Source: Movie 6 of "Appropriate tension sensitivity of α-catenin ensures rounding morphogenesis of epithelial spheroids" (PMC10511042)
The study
The authors culture epithelial cells in suspension in non-adhesive microwells that set the starting shape of the cell mass, and test how the tension sensitivity of α-catenin, a component of adherens junctions that binds vinculin under tension, affects the shape of the mass over time.

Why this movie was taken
It tests reduced tension sensitivity. The cells are R2/7, an α-catenin-deficient subclone of the human colorectal cancer line DLD-1, stably expressing full-length α-catenin with the L344P point mutation, which cannot bind vinculin. Dispersed cells were seeded into elongated V-bottomed rectangular microwells. Imaging is phase contrast, seen from above, with no fluorescent marker. Three whole wells stand side by side, with parts of neighbouring wells at the edges; all are labelled L344P. The bright lines at the well corners and along the middle are read here as parts of the microwell. The printed clock runs from 00:00 to 48:00 (hours:minutes); 289 frames implies about 10 min per frame. Scale bar 200 µm.

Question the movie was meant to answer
What happens to the shape and outline of masses of cells expressing this mutant over 48 h, and when?

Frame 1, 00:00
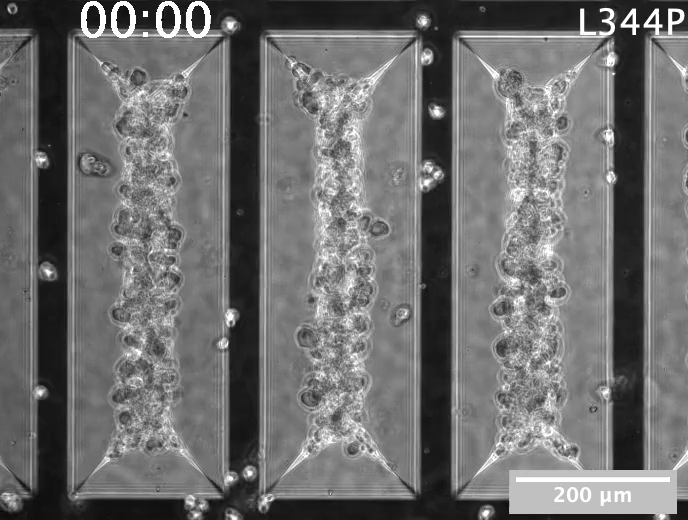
Epithelial cells stripped of a substrate have only one another to hold, so adhesion between neighbours and tension in their cortical actomyosin are the likely forces that shape the mass. E-cadherin joins the cells, and β-catenin and α-catenin link it to actin. In other work, pulling on α-catenin opens its middle region, and vinculin then binds and reinforces the actin link (PMC4843013). These R2/7 cells lack their own α-catenin and carry L344P, which still bridges cadherin to actin but cannot bind vinculin. The experiment asks whether junctions without that reinforcement can pass enough tension from cell to cell to compact, shorten or round an elongated mass.

At time zero the cells are settled rather than organised. They have gathered along the bottom of each V into a strip roughly 470 µm long and 70 µm wide, with some trailing into the corner grooves, so gravity and the well have set this shape. Individual round cells bulge from a scalloped edge, each with its own outline, and a few lie apart on the slopes and on the ridges between wells. No smooth shared surface has formed, which suggests little compaction so far, although phase contrast cannot show whether cadherin contacts have begun to form inside.

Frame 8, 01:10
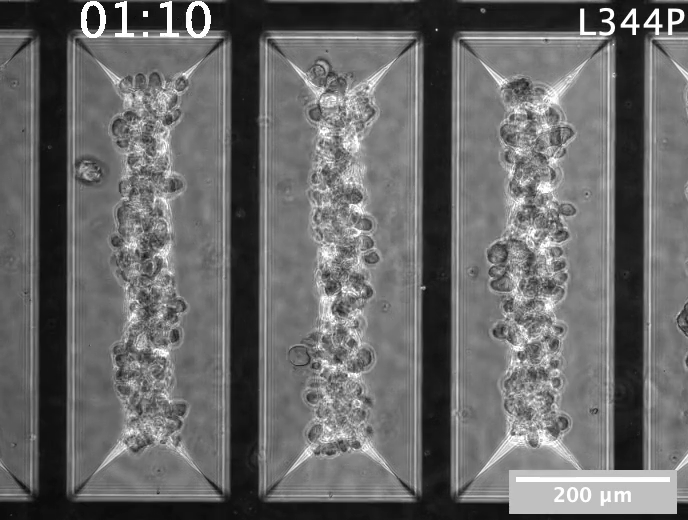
The cells are still collecting and rearranging locally, with no sign yet of the mass contracting as a whole. Within the first 20 minutes, most cells trailing in the corner grooves join the ends of the strips, and some loose on the slopes probably roll down into them. Cells on the flat ridges between wells disappear within the first 10 minutes, too abruptly for settling under gravity, so they were probably washed off. After that each strip keeps roughly its starting length, about 460-490 µm.

The edge becomes more uneven: from about 40 minutes, groups of cells bulge sideways between narrower stretches, most clearly midway along the right-hand mass, and individual cells stay rounded. Neighbours are probably gathering into small clumps through early cadherin contacts while cortical tension keeps exposed cells round. Rolling and settling could also contribute. Apparently two cells isolated on the left-hand slope change from a two-lobed to a rounder outline, hinting that L344P cells can adhere locally. Seventy minutes is too early to blame the mutation for the lack of shortening.

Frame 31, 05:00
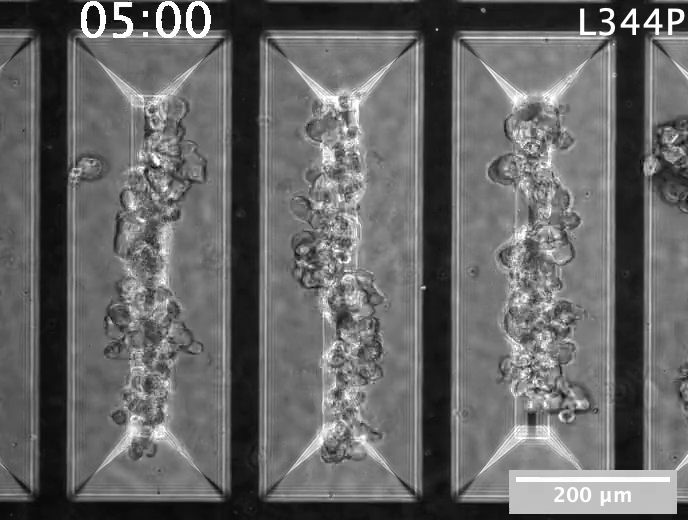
The L344P cells are now gathering into local clumps, but the masses are not yet shortening as whole bodies. Until about 03:00 each strip stays nearly straight and mostly shuffles cells at its edge. Larger clumps then bulge out, and between 04:20 and 05:00 the change is fast: the middle mass goes from a straight strip to two offset segments, one end of the left-hand mass swings sideways and bares part of its groove at 05:00, and all three show lobes joined by narrow stretches. Several lobes have smoother margins than the single round cells seen earlier, consistent with neighbours adhering and compacting.

Shortening is small and uneven. The right-hand mass has drawn back from one end, to about 410 µm, while the others remain near 460 µm. Contacts probably strengthen first within small groups, each compacting toward its own centre, while links between groups are still forming. Cell crawling or rolling could also shift the clumps, and nothing here reports tension. In companion movies of the same wells, masses with full-length α-catenin (1-906) or the parental line's own α-catenin begin to draw in at about 03:00-04:20 and span about 250-355 µm by 05:00. The L344P masses are therefore late, which suggests an effect of the mutation, although unequal cell numbers could contribute.

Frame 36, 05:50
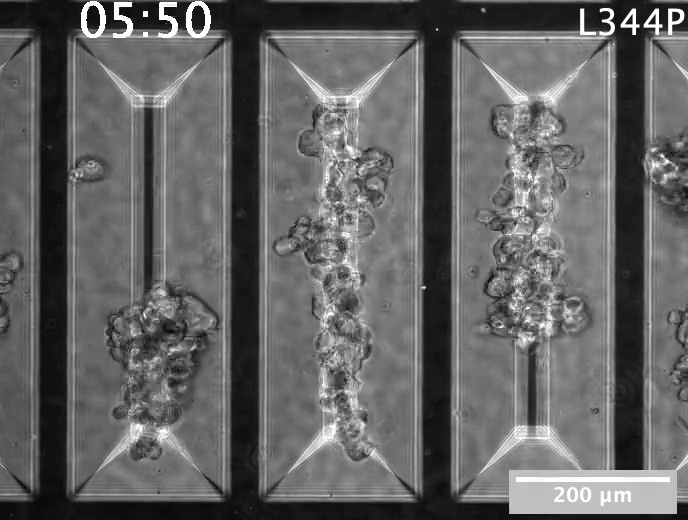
The L344P cells can hold together well enough to move as one body, and the left-hand mass now collapses by folding rather than by steady shortening. The end that swung out is back in the groove by 05:20, and the mass again fills it at about 470 µm. By 05:30 one half has lifted out and bunched on the slope, still joined to the other half. It then swings back onto that half, leaving a broader, probably thicker mass that spans about 230 µm by 05:50. Uneven contraction or contact growth across the strip probably bent it until it came free. A fluid disturbance is less likely, since the isolated pair nearby stays put.

The right-hand mass retracts further from the same end, to about 310 µm, drawing in its side branch. The middle mass stays near 460 µm and realigns, so its earlier offset was temporary. Links between groups survive this folding although their α-catenin cannot bind vinculin. In other work α-catenin's own actin-binding domain grips harder under load (PMC9402232), and vinculin can also join through β-catenin (PMC11226457), so either could carry the load here. Bumpy outlines and visible single cells suggest that shortening is outpacing surface smoothing.

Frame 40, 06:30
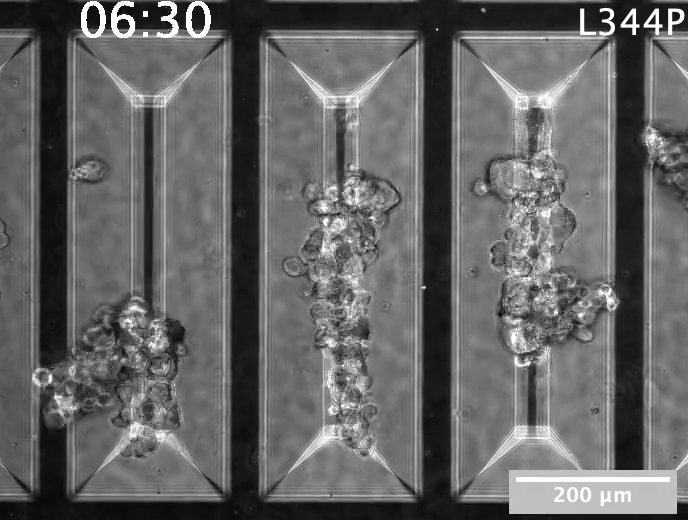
The middle and right-hand L344P masses now shorten along the groove while the left-hand one is still unfolding and refolding, so cells whose α-catenin cannot bind vinculin still move together over long distances. The middle mass, full-length until now, draws in steadily from one end, from about 450 to 370 µm, while its opposite end barely moves. Its retreating cells bunch into a wider head with a smooth, domed lobe. The right-hand mass reaches about 270 µm. Its previously stable end merges into a broad lobe, then pulls in abruptly after 06:20, while its other end shifts slightly outward and a side arm extends up the slope. Cortical contraction or the growth of cell contacts probably gathers cells into lobes until their hold on neighbours exceeds friction with the groove.

In the left-hand mass, part swings out sideways by 06:00 and then reaches the ridge. Movement upslope argues against gravity and suggests uneven forces inside the mass, though the depth is unclear. Outlines remain lumpy, so shortening is still outrunning overall rounding.

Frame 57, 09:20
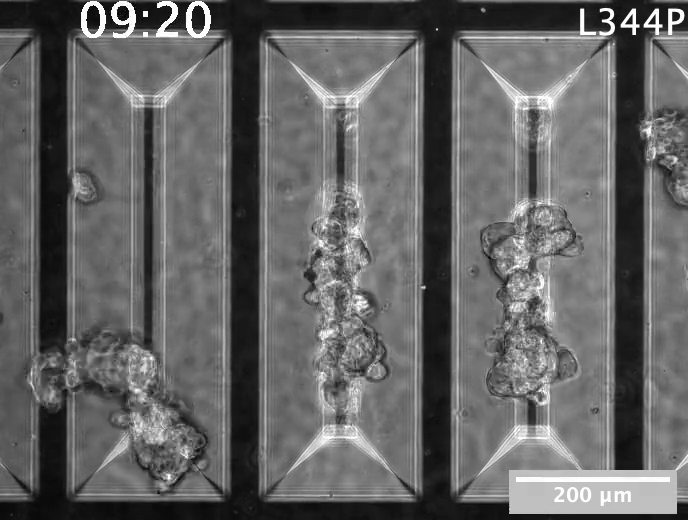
The L344P cells keep shortening in steps, and they gather into several compact lobes rather than one round body. The middle mass stalls near 370 µm until 07:30, with a kink near its previously anchored end. That end then retreats about 60 µm by 08:00 and the kink straightens, but the opposite end pushes out by about 30-40 µm meanwhile, so part of this step is the column sliding as a whole; its length falls to about 330 µm. The far end then draws back, leaving about 300 µm. Release of grip on the groove could explain the sudden step.

The right-hand mass takes its side arm back into the column, lengthens briefly to about 280 µm, then returns to roughly 255 µm as two broad lobes joined by a waist. Cells in the larger lobe blend together, suggesting local compaction.

The left-hand mass opens after 08:20 into a bent chain of two clumps joined by a narrow neck. Its length along the bend is about 330 µm, so much of its earlier loss of span was folding. The neck holds, so these junctions bear some load without vinculin on α-catenin, but the load may be shared too unevenly to round the whole mass.

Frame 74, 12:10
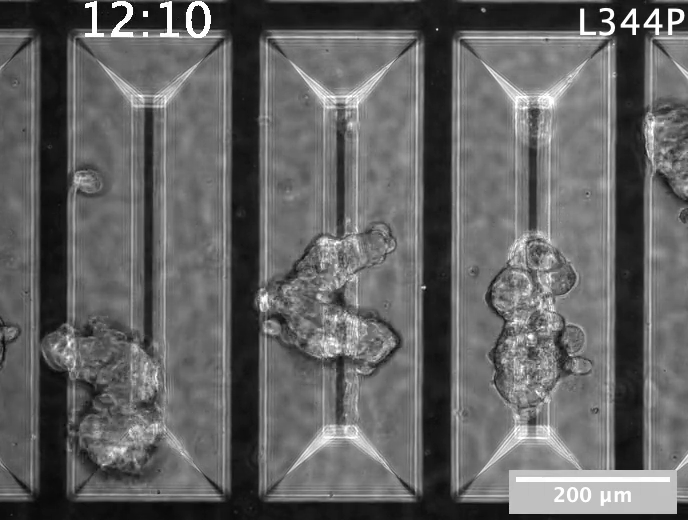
The L344P cells are now compacting and bending as much as they shorten. The middle mass draws in from about 300 to 215 µm by 10:20, both ends retreating. After 11:10 it bows sideways into a V whose apex reaches the ridge by 12:10. Its ends are about 200 µm apart along the groove, but it measures roughly 300 µm around the bend, so the last change is folding, not lost length. One flank probably contracts harder than the other, pulling the arms together; crawling up the slope is less likely, though the apex may grip the ridge.

The left-hand mass closes its chain: the narrow neck becomes a broad contact by about 09:50, and the far clump then swings in beneath the other. The right-hand mass shortens only to about 240 µm while its waist fills out. Cells blend together and margins smooth, so the uneven load-sharing I proposed does not prevent neighbouring lobes from joining, although none of the masses is round yet.

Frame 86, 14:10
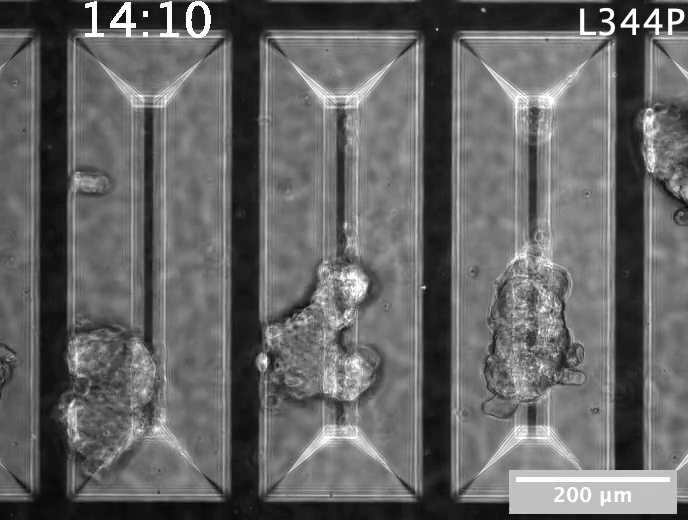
The L344P cells are now merging lobes into broader bodies, so shape change comes more from fusion than from further sliding along the groove. In the right-hand mass, the lobes at one end lose their boundaries between about 12:50 and 13:50, leaving a single blunt column about 200 µm long. A few cells still protrude from its sides and from its end nearer the end wall, probably held by weak or small contacts.

The middle mass opens its V into an arc by 12:30-12:50, so the earlier fold was partly reversible. Its arms then shorten and thicken into two rounded heads joined by a broad body on the slope. The ridge-facing side widens along the ridge edge from about 13:30, which suggests grip there and may be keeping the notch open, although the two heads may simply be compacting separately.

The left-hand mass draws in its arm by about 13:10 and compacts to roughly 190 by 120 µm, with a cleft still marking the former clumps; a cell or two briefly protrude into its corner groove. Masses whose α-catenin cannot bind vinculin thus compact, but rounding remains incomplete.

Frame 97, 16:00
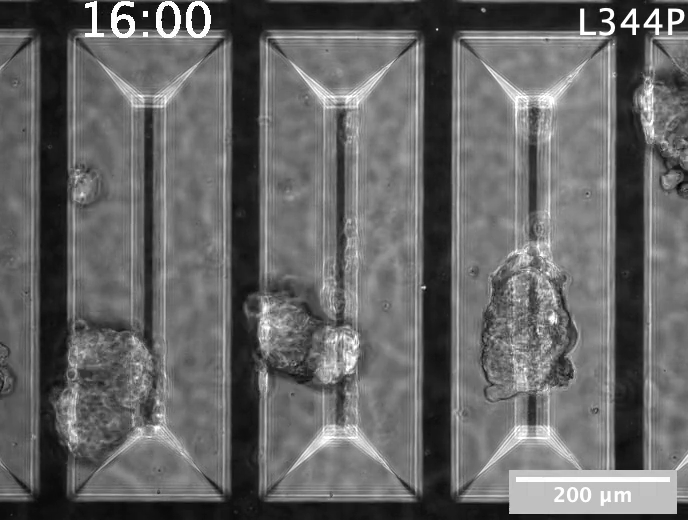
The L344P cells now complete a large fold-and-merge in the middle mass. The arm farther along the groove holds until about 14:50, leaves it by 15:00 and is drawn onto the slope body, with its outline lost into that body by 15:40. A few cells stay behind in the groove, probably because their grip on it exceeded their hold on neighbours. Ridge contact persists while the arm comes in, so my idea that ridge grip kept the notch open looks weak. By 16:00 two broad lobes remain, one on the slope and ridge and one in the groove, spanning about 150 by 125 µm with the long axis across the well. Some of the lost area may be cells stacking in depth.

The right-hand mass draws in most protruding side cells and smooths its edge while staying about 200 µm long. The left-hand mass retracts its pointed tail, and its cleft shallows. Surface smoothing therefore proceeds without vinculin binding to α-catenin, though more slowly than shortening.

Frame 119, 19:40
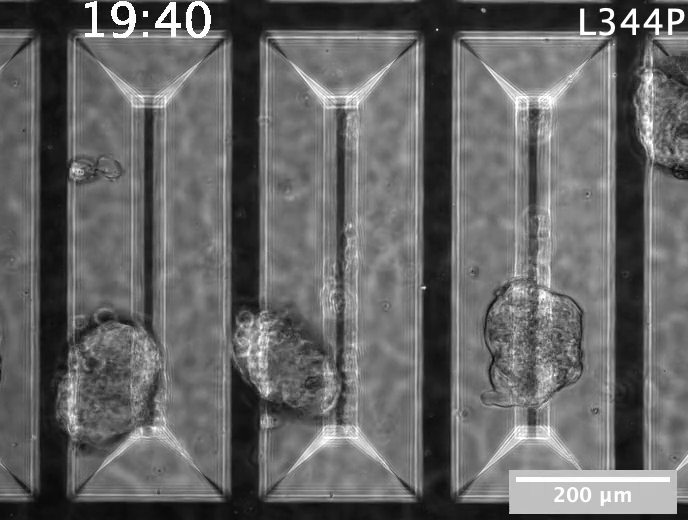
The L344P masses now shift from shortening to rounding: lobes fuse and surfaces smooth in all three wells. The middle mass first straightens, its bent lobes aligning by 16:40 into an oblique column about 200 µm long between ridge and groove. Its waist then fills gradually, leaving an ovoid near 190 by 105 µm. The inner end slips almost out of the groove, so the compactness at 16:00 was partly folding.

The right-hand mass shortens from about 205 to 170 µm, mostly before 17:50, as its tapered end rounds off and leaves cells in the groove. A cell or small clump bulges there from about 17:00, stands as a separate rounded body from 18:00 to 18:40, and is gone by 18:50, drawn in or hidden beneath the mass. An elongated cell at the opposite end keeps protruding. The left-hand mass barely shortens but loses most of its cleft. Cortical tension with growing cell contact probably drives this slow merging, without vinculin at α-catenin.

The isolated pair opens from a compact knot to two lobes on a narrow contact, so small-scale compaction looks reversible; division or changing orientation could contribute.

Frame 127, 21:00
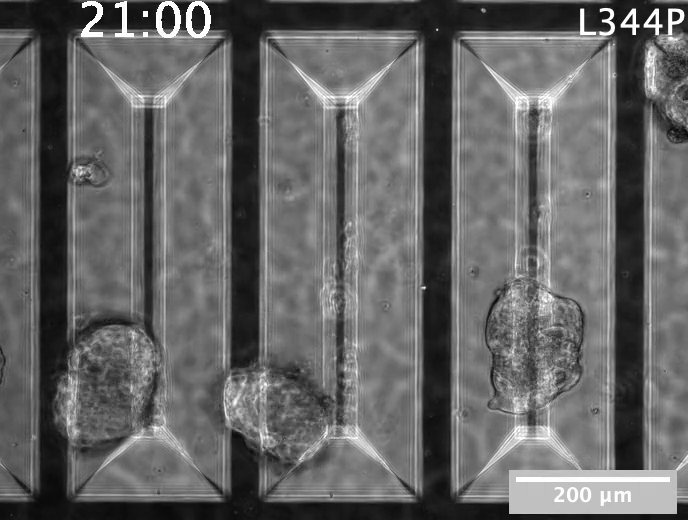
The L344P cells are rounding the middle mass further, but it moves as one body while doing so. By 20:10 it has jumped along the ridge toward the well's end wall, taking in or covering a small clump there. It draws off the ridge into a rounder outline by 20:50, then by 21:00 swings back out over it, its inner end clearing the groove. A dark spot near the groove end travels with the mass and then shifts to its rim, so the body probably rotates. Its long axis falls from about 190 to 155-165 µm, though tilt may account for some or all of this. Uneven contraction with release of grip is one likely cause.

The left mass smooths one end by about 20:20; one round cell there moves to the ridge-facing corner and stays outside the body rather than joining it. The right mass keeps its shoulders, its length and the protruding flap at the end nearer the end wall, so smoothing in one mass does not mean rounding in all.

The isolated pair closes again by about 20:20, which supports reversible compaction or reorientation over division alone.

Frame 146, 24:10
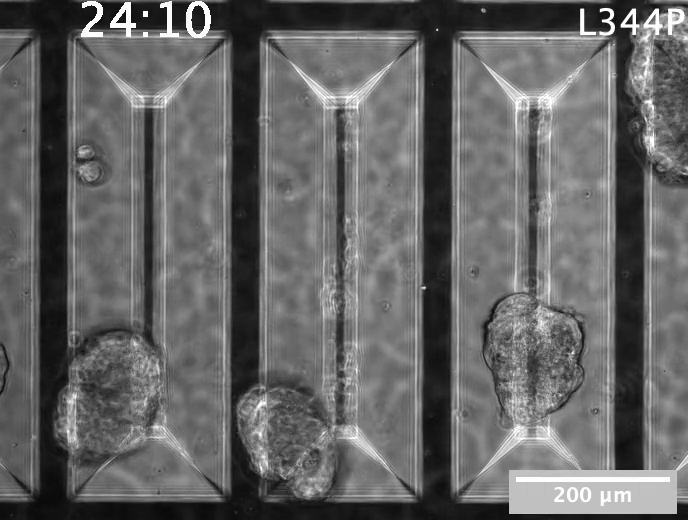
The L344P cells have largely stopped compacting, and what changes now is mostly the orientation of whole masses. The middle mass swings off the ridge into the well corner by 22:00 and measures about 170 µm along its long axis at 24:10, so its shorter outline at 21:00 was probably a tilted view rather than lasting rounding. It now lies across the corner between side and end slopes, and the corner edge shows through it as a diagonal line that stays put while the mass shifts. The part beyond that line is therefore no good evidence for a separate lobe.

The right mass keeps its shape and its flap until 23:40; by 24:10 the flap has joined a tapered end and the body has slid toward the end wall, still about 170 µm long. Local grip probably gave way. The left mass creeps the same way without shortening.

The isolated pair reopens into two round lobes by 22:40, suggesting that even a small L344P contact fluctuates, although reorientation remains possible.

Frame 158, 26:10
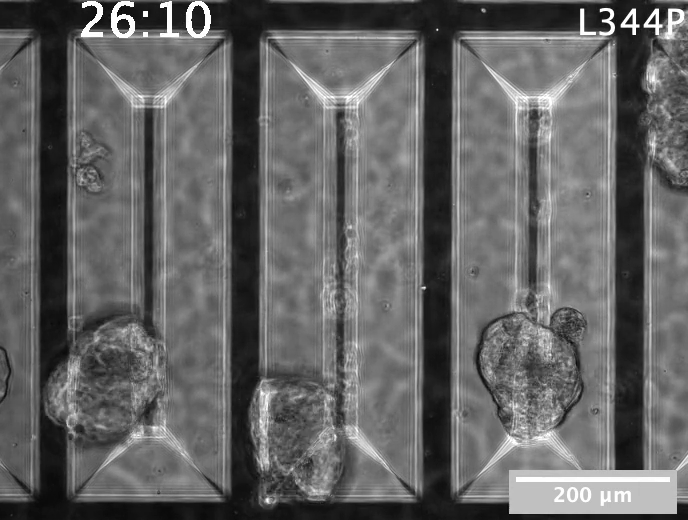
The L344P cells are still remodelling the surface of the masses, and the right-hand mass resolves its shoulder by splitting off a bud rather than absorbing it. A few cells protrude there by 24:30, gather into one lobe by 25:10 and round into a compact bud about 45 µm across, held by a narrow contact, while the main body becomes a smoother ovoid still about 160 µm long. The bud's cells probably pull more strongly on one another than on the body, though rotation could have exposed a lobe hidden beneath. The body slides further toward the end wall, leaving cells in the groove.

The left-hand mass reverses its creep, moving away from the end wall and bulging further over the ridge. The middle mass draws partly off the ridge and squares off, still lying across the corner, while a few cells protrude in the well corner.

After 25:10 the isolated pair turns angular and multi-lobed; protrusion, blebbing or division are all possible.

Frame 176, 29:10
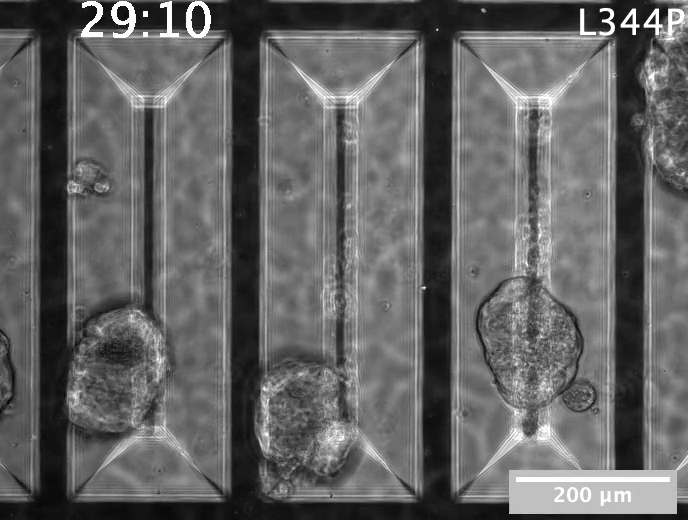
The L344P cells are now mostly smoothing their masses, with little further shortening. The left-hand mass gradually draws in its overhang from the ridge, mainly after 27:10, leaving an ovoid about 160 by 125 µm. Cortical contraction probably helps, although tilting off the ridge would also narrow it.

The right-hand bud still stands clear at 26:20 and is lost against the body by 26:30. At 26:50 a few small round cells emerge near the opposite end and gather into one ball about 40 µm across by 27:20, which stays beside the body without merging. Because they first appear as separate cells, a second group leaving the body fits better than the first bud carried round intact, but the body shifts at the same moment and rotation cannot be excluded. The body then slides about 40 µm away from the end wall while staying near 165-175 µm long, so movement and shortening remain separate.

The middle mass rounds its squared end from about 27:40 and draws back from the end wall by about 25 µm, while the cells in the corner stay where they are.

The isolated cluster rounds up and bears two small spheres, consistent with division or blebbing, including cell death.

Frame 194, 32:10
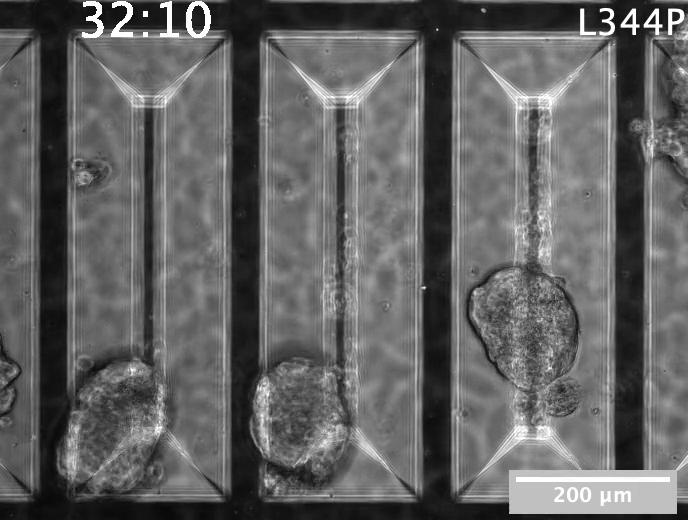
The L344P masses are again moving as whole bodies, and the left-hand one travels about 70-80 µm toward the end wall. Its leading side advances first, stretching it from about 160 to 190 µm by 30:40. Its rear follows after 31:10, leaving an oblique ovoid near 170 µm, so the stretch is temporary. A dark patch shifts to the rear rim by 30:10 and is lost there by 31:40, which suggests rolling along with sliding. Uneven contraction and loss of rear grip probably drive the move.

The right-hand mass draws back from that wall and shortens to about 155 µm while widening to 135-140 µm. Cells that protrude from its shoulder around 30:40 are nearly flush by 32:10. The bud now touches the tapered end but keeps its own outline.

The middle mass looks rounder as less of it lies over the end slope, leaving a few cells behind in the corner. In the isolated cluster, small refractile spheres come and go within tens of minutes beside a body that persists, which fits blebbing better than division; whether its cells are dying is unclear.

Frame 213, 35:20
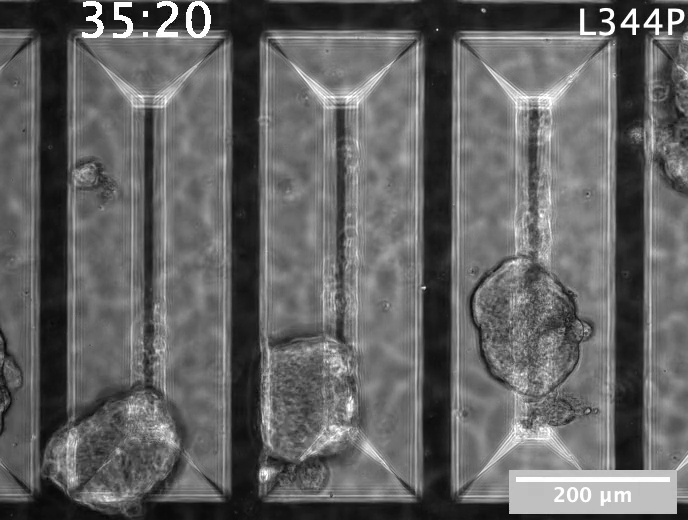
The L344P masses still move more than they shorten, and weakly held cells are being left behind. The middle mass draws off the ridge and away from the end wall between about 32:40 and 34:20, becoming a squared body near 155 by 120 µm. Its straight sides follow the ridge edge and groove, so contact with the well probably shapes it, although any part overhanging the dark ridge is hard to see. The cells it leaves in the corner stand clear as a small clump by 33:40.

The left-hand mass swings farther over the ridge, its long axis turning across the well and uncovering cells in the groove. A dark patch moves toward its groove-facing rim by 33:40 and then fades, again suggesting rolling.

The right-hand mass relengthens to about 175 µm and buds out a rounded cell or small clump by 33:40. Its older bud loosens into a flattened clump bearing small round bodies, perhaps through spreading or cell death, and a second small clump shows across the groove from it by 33:30. The isolated cluster keeps a compact body.

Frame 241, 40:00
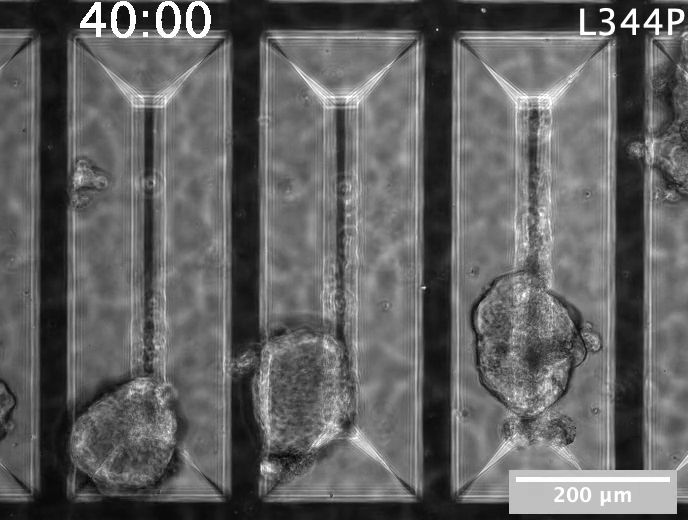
The L344P cells still round their masses late in the movie, but each mass does it differently. The left-hand mass stays over the ridge until 36:10, draws back into the well between then and 37:40, and settles as a rounder body near 150 by 140 µm. Cortical contraction probably helps, although tilting back down the slope would also shorten its outline.

The middle mass blunts its squared corners but stays about 165 µm long. A few cells come out at its ridge-side corner by 36:10, round into a ball by 36:50 and remain on the ridge, while the end-wall clump becomes largely hidden by or joined to the body.

The right-hand mass stays near 180 µm long and slides about 20 µm toward the end wall, mostly after 37:40. A strand trails from its rear into the groove, probably cells still gripping it, and a notch deepens on one shoulder. The clumps left at its front still adhere to it: between 39:20 and 39:50 the front is drawn out into a tapered stalk joined to both clumps at the corner grooves, and by 40:00 it is rounded again with the clumps outside. This stretch and recoil shows contacts that hold for a time and then yield, so whole-body cohesion coexists with weak hold on edge cells.

